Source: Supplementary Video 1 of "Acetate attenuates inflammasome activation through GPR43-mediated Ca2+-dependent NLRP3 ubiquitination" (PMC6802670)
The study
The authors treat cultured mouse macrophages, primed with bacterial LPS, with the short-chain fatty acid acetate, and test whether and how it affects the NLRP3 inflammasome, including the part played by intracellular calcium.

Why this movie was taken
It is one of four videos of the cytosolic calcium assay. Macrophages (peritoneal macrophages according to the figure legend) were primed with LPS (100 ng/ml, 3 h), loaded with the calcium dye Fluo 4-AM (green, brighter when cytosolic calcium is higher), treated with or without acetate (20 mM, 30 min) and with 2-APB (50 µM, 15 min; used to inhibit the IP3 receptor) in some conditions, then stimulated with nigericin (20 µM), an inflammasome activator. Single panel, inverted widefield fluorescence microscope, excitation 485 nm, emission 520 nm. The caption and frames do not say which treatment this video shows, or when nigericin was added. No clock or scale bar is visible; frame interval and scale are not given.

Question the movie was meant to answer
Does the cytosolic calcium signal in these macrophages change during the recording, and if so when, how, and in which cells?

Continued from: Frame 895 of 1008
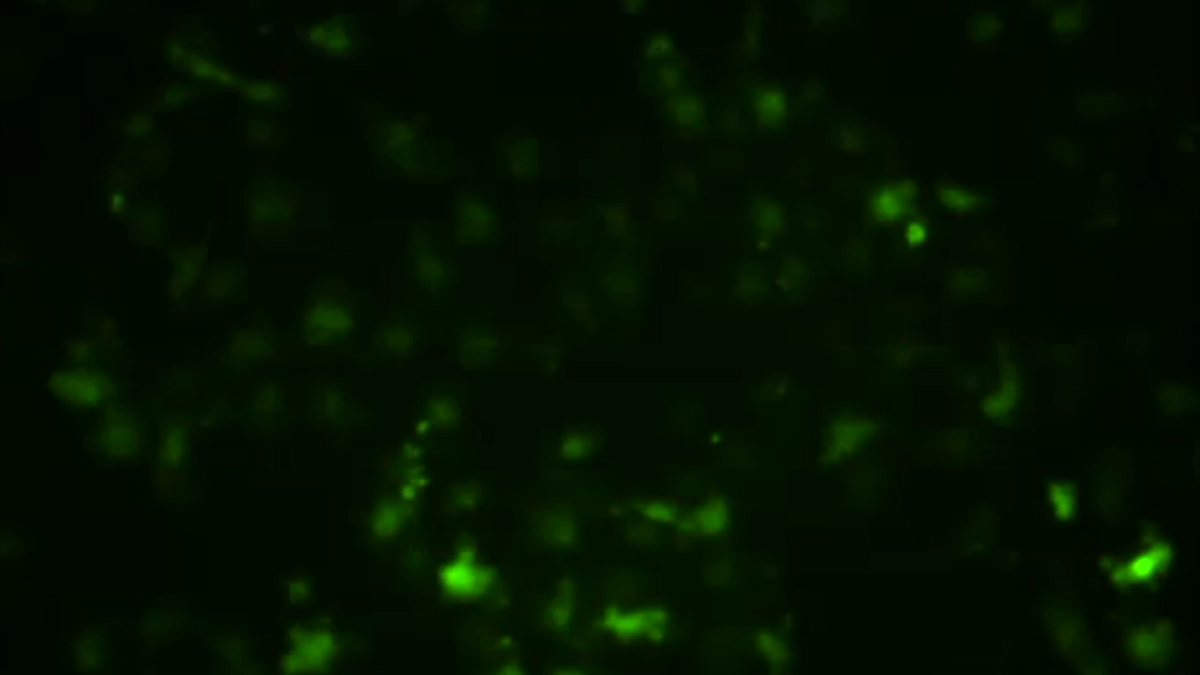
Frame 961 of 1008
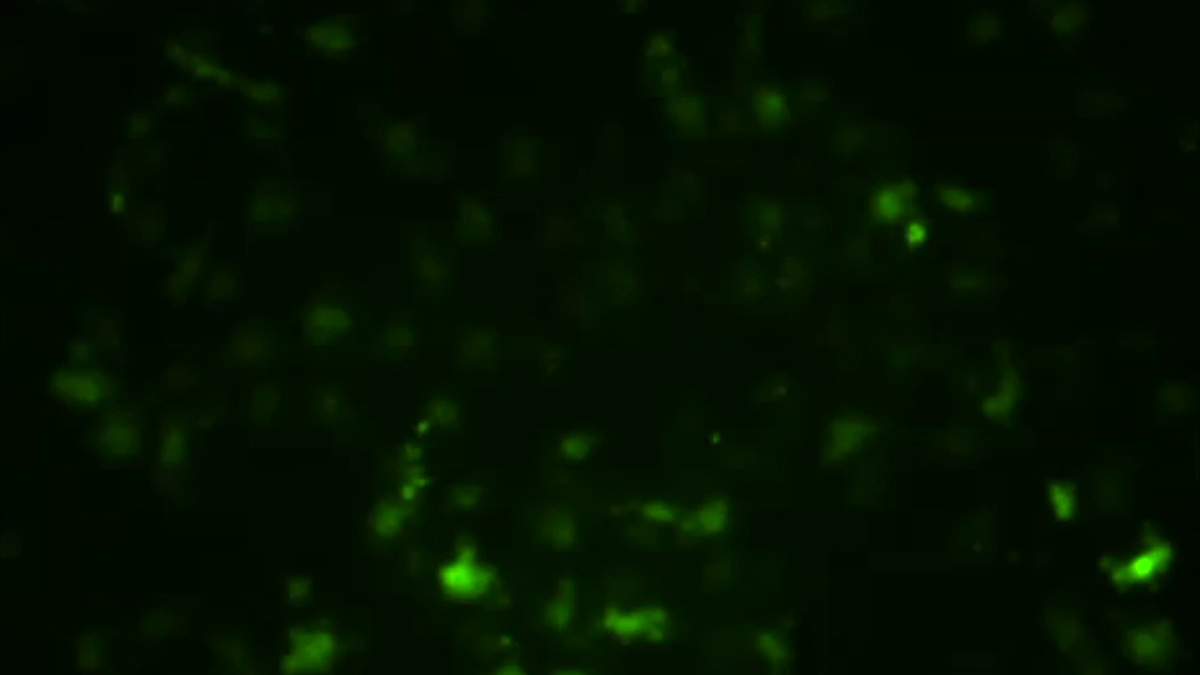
The macrophages end this interval dimmer than they began, with no calcium rise, spike or wave. The median cell loses about 12% of its Fluo-4 signal, almost all of it at the redraw early in the interval, and is now near a third of its pre-nigericin level. The large angular cell and the curved elongated cell each lose more than a tenth, and the brightest compact cells about 3%. The small round cell holds. The haze between cells rises only slightly now, as expected if the cells have little dye left to release.

Timing limits what the absence of rupture can mean. In other work, nigericin depletes potassium within minutes, but gasdermin pores and lysis usually take tens of minutes in primed macrophages, and permeability comes before lysis (PMC5682879). Without a known frame interval, these cells may have been filmed before lysis, or while already leaking. Potassium loss and even inflammasome assembly could be under way without a change that this dye would show.

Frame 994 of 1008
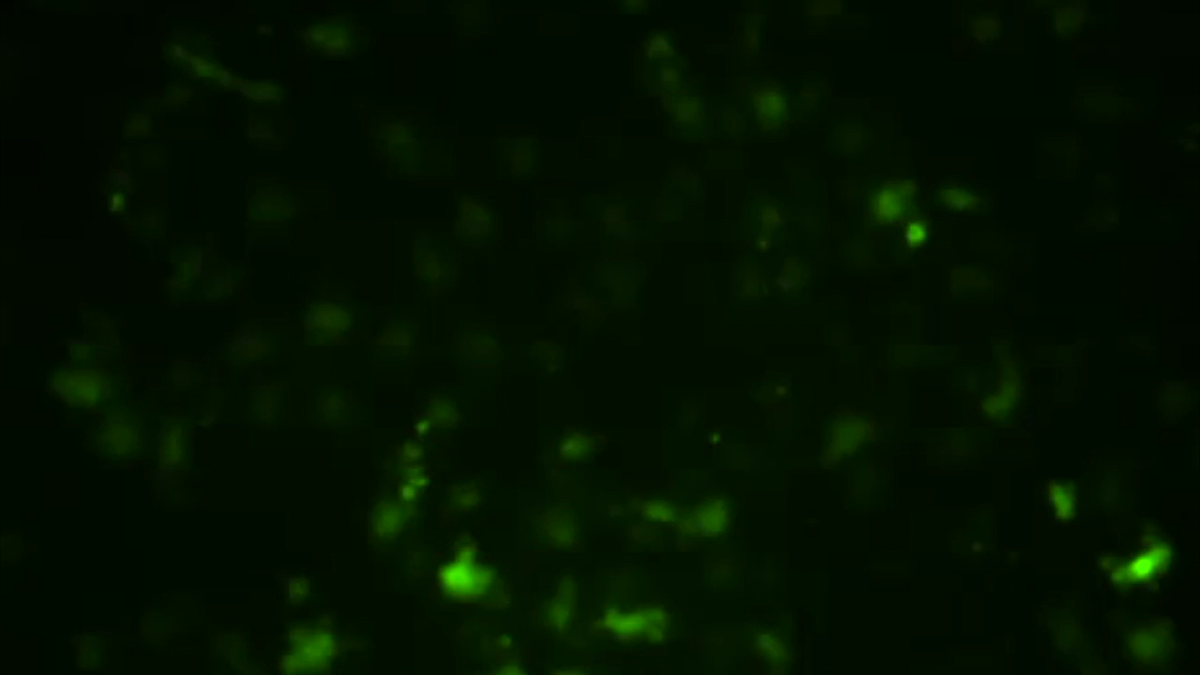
Most macrophages lose another tenth or so of their Fluo-4 signal near the end of the recording. The small round cell holds, and the brightest compact cells lose between 1 and 5%. No cell spikes, passes a wave to a neighbour or abruptly empties of dye.

Over the whole movie, these acetate-treated cells roughly double their signal after nigericin, in a slow, staggered rise that reaches almost every cell and peaks near frame 290. A long, uneven fall follows, and the median cell ends at about a third of its pre-nigericin level; only about one cell in ten remains above it. Calcium entry or release best explains the rise, with refocusing responsible for a small part. The fall goes too low to be calcium clearance alone, and the haze that grows between the cells makes loss of dye to the medium its likeliest main cause, with acidification possible. IP3-receptor release is neither shown nor excluded. Whether acetate kept the response small rests on matched recordings without acetate and with 2-APB, ideally calibrated with ionomycin.

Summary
LPS primes macrophages to make NLRP3 and pro-IL-1β. Nigericin then drives potassium out, which triggers NLRP3 assembly. Calcium may contribute, and Fluo-4 reports its cytosolic level only while the dye stays in the cell.

These acetate-treated cells held a steady baseline until nigericin was added, when the dish shifted and blurred (about frames 126 to 142). Some cells had nearly doubled by frame 145. Almost all then rose, each at its own pace, to a median of about 1.9 times baseline at frame 271; typical cells peaked near frame 290, and several grew rounded lobes. A continuous, uneven fall followed. The median cell was back at baseline by about frame 525 and at a third of it by the end, while about one cell in ten stayed above baseline. A haze grew between cells as they faded. Apparent pauses in dim cells reflect video compression, which shows their loss mainly at redraws every 75 frames.

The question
Yes. After nigericin, cytosolic calcium very probably rises in nearly every cell, about two-fold in Fluo-4 signal, slowly and out of step, with no wave or oscillation. Refocusing explains little, because the light summed over the field rises about 75% by frame 301. The later fall is a poor measure of calcium: most cells drop well below their resting level while the surround brightens, so dye loss is the likeliest main cause, with acidification possible.

In the companion recordings, cells primed without acetate rise to about 2.4 times baseline, and LPS plus 2-APB cells to about 2.6, both partly saturated and so underestimated. Acetate plus 2-APB cells reach about 1.8. A smaller rise with acetate is therefore suggested, but these are single fields with different starting brightness. The 2-APB fields do not by themselves show whether IP3 receptors are involved.

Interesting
1. Fading and haze go together. Both occur here, in the LPS-only field and with acetate plus 2-APB; with LPS plus 2-APB most cells stay bright and the surround stays almost dark. Dye may leave through transporters or gasdermin pores. I am fairly confident that dye leaves, but unsure how. A membrane-impermeant DNA dye and ASC specks, with probenecid or gasdermin D-deficient cells, would separate these.

2. A few compact cells and one small round cell keep their signal under the same light, which argues against bleaching. They may be resistant cells, or cells with bound or trapped dye. Ionomycin, then a chelator, would show whether their dye still responds to calcium.

3. Rounded lobes appear on several cells between frames 145 and 301, while the field stays in place. Blebbing or swelling after potassium loss is plausible, but focal drift may contribute because the beaded patch softens. A membrane dye with z-stacks and high extracellular potassium would test it.

